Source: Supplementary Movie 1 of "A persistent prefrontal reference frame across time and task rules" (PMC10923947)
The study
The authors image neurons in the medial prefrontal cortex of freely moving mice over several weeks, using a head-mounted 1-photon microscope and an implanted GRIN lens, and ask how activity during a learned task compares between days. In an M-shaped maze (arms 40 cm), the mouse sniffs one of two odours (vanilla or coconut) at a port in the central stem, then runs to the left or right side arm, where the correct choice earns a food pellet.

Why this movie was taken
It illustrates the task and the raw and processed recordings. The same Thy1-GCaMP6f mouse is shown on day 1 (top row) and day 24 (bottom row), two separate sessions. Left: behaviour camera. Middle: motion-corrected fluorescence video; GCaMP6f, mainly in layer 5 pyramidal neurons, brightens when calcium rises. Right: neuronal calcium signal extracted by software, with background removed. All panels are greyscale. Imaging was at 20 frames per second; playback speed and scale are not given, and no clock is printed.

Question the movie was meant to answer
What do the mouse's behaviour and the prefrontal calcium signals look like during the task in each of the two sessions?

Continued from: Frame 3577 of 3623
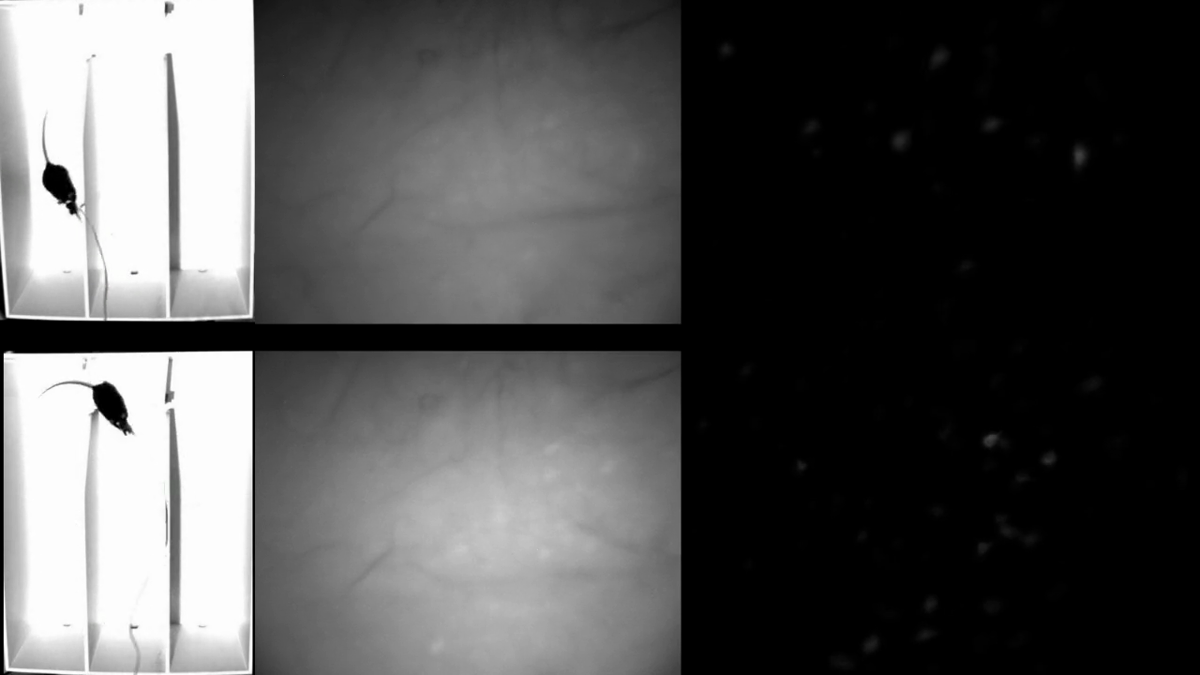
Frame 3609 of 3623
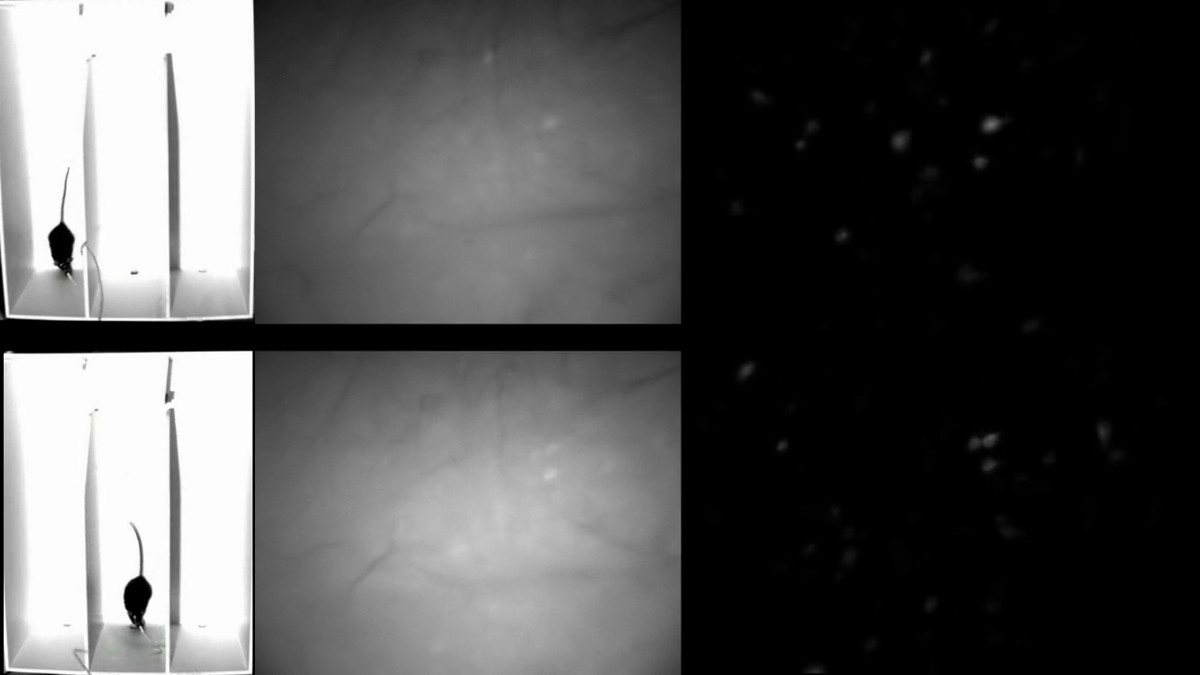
The prefrontal population on day 1 switches again as the mouse resumes its run and reaches the left arm end, so the earlier slowing was only a brief interruption. One soma prominent during the slowing fades. Another, clear in the raw fluorescence, brightens just before arrival and stays lit with the head down at the closed end, while several scattered cells join after arrival. The set is partly carried over: one soma dims as the run resumes, then brightens again near the end. This fits the arrival activity seen before arm-end quieting, and reward expectation or approach could drive it, although no pellet is visible.

On day 24 the mouse runs down the stem and reaches the port. The group from stem entry partly fades, while a peripheral soma and a few close neighbours come on during the run, one sharp in the raw signal. Recruitment is still modest, as at earlier arrivals; the broad port group has not formed yet.

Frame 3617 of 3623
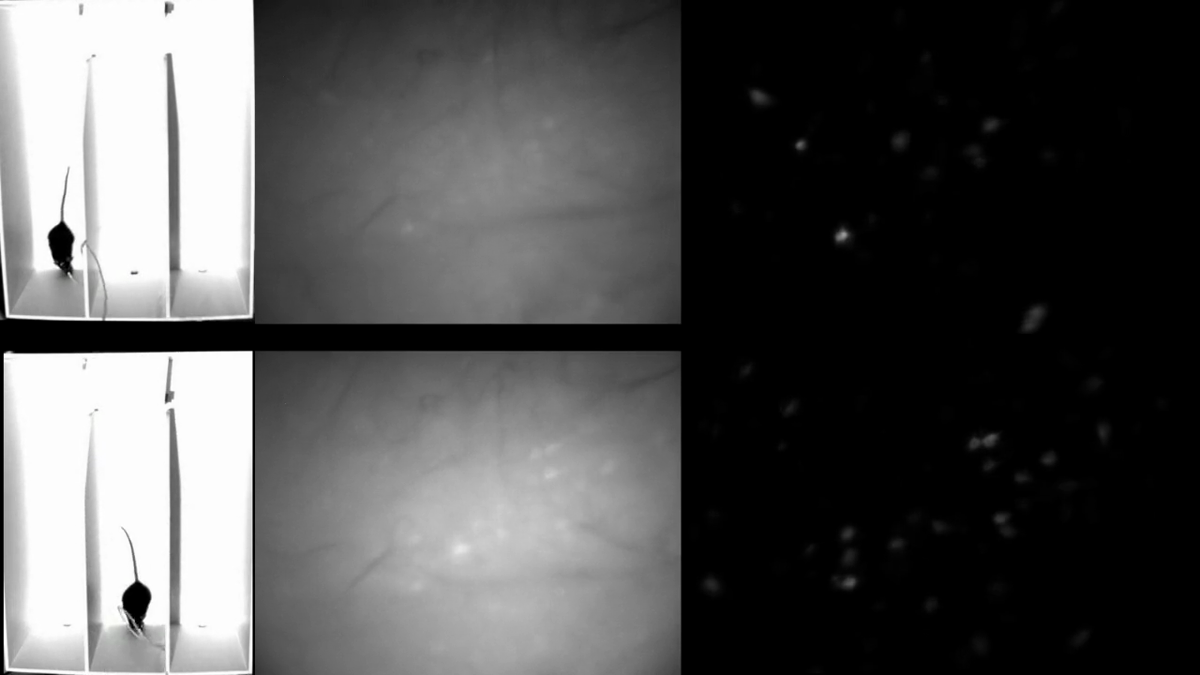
On day 24 the port group assembles again, the sixth build-up after a return in this session, and it follows arrival rather than the run. The mouse shifts only slightly at the port while a peripheral soma from the run fades, a close pair stays lit, and many dim neighbours join. Several are clear in the raw fluorescence, so locomotion alone does not explain this recruitment; expectation, port contact or odour sampling could. The brightest raw spot is only weak after extraction and may include out-of-focus fluorescence.

On day 1 activity changes hands while the mouse stays head-down at the arm end. The soma that led on arrival fades, and at least three others brighten, one of them visible in the raw signal. The brightest newcomer is the soma that flared after every earlier day 1 arrival. It lies where a day 24 arrival neuron lies, so it is probably the same cell, tied to reaching the food end across both arms and both days. A cell lit at the day 24 port is a close neighbour, about one cell diameter away, so the two phases use adjacent but distinct neurons. The full quieting has not set in.

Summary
Medial prefrontal neurons, mainly layer 5, fire in brief, ordered groups as one mouse waits at the port, runs to an arm and pauses at its end. GCaMP6f reports recent firing. No clock is printed, so times are frame numbers. Doors shut the side arms when the mouse returns and both open for the choice. On day 24 the mouse makes six arm runs (left, left, right, left, right, left) and returns to the port each time. Few cells are active on the way down the stem; many join at the port (689, 1417, 2313, 2465, 3209, 3617). Other groups take over in the stem and arm, then the same arrival neurons fire at either arm end (1457, 2545). Activity thins during the head-down pause (857, 1905, 2953) and often rises again before or during departure (1233, 3553). One left visit (2313) is different: short and without quieting. On day 1 the mouse makes five runs, three right then two left, with a similar sequence. Its port stays are about as active as its arrivals before right runs and weaker later (857, 3553), whereas on day 24 port activity exceeds arrival activity.

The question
The movie answers this largely. It shows, in both sessions, port visits, free choices, arm runs and head-down pauses, each with its own sparse calcium pattern. Patterns recur within a session and partly across 24 days: arrival maps correlate about 0.9 or higher for most arrivals within a day and about 0.7 between days, against 0.2 for shifted maps. Port and stem patterns before right runs also match between days (about 0.5-0.75), and a junction cell is shared (1457). Whether overall activity increased is unresolved, because display scaling is unknown and trials are few. Odour identity, pellets and correctness are not visible, so odour, choice and reward coding cannot be fully separated.

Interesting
1. The same neurons fire at food-end arrival in both arms and both sessions (561, 1457, 2545, 2953). This suggests a signal for reaching the goal that ignores which arm was taken. Confidence is high for recurrence, moderate for meaning, since stopping also recurs. Test: make the mouse stop mid-arm, or move the food site.

2. Stem neurons bright before right runs are weak before left runs, in both sessions (1417, 2497, 2545, 3209). In the left run before 2313 they show the right-run pattern (0.97) although the mouse goes left, which suggests that they carry the odour or intended side, and that this trial was probably an error. Confidence is high for the pattern, moderate for the reading. Test: align to odour identity and compare correct with error trials.

3. After that run the population stays active and the mouse leaves after about 210 frames, whereas in the other pauses, about 420-590 frames long, it falls to a few cells (561, 2953). Eating, rather than arrival or stillness, may quiet it. Late quieting after a posture shift on day 1 (1905) would fit a late start to eating. Confidence is high for the contrast, low for the cause because it is one visit. Test: withhold or delay pellets, and film the mouth.

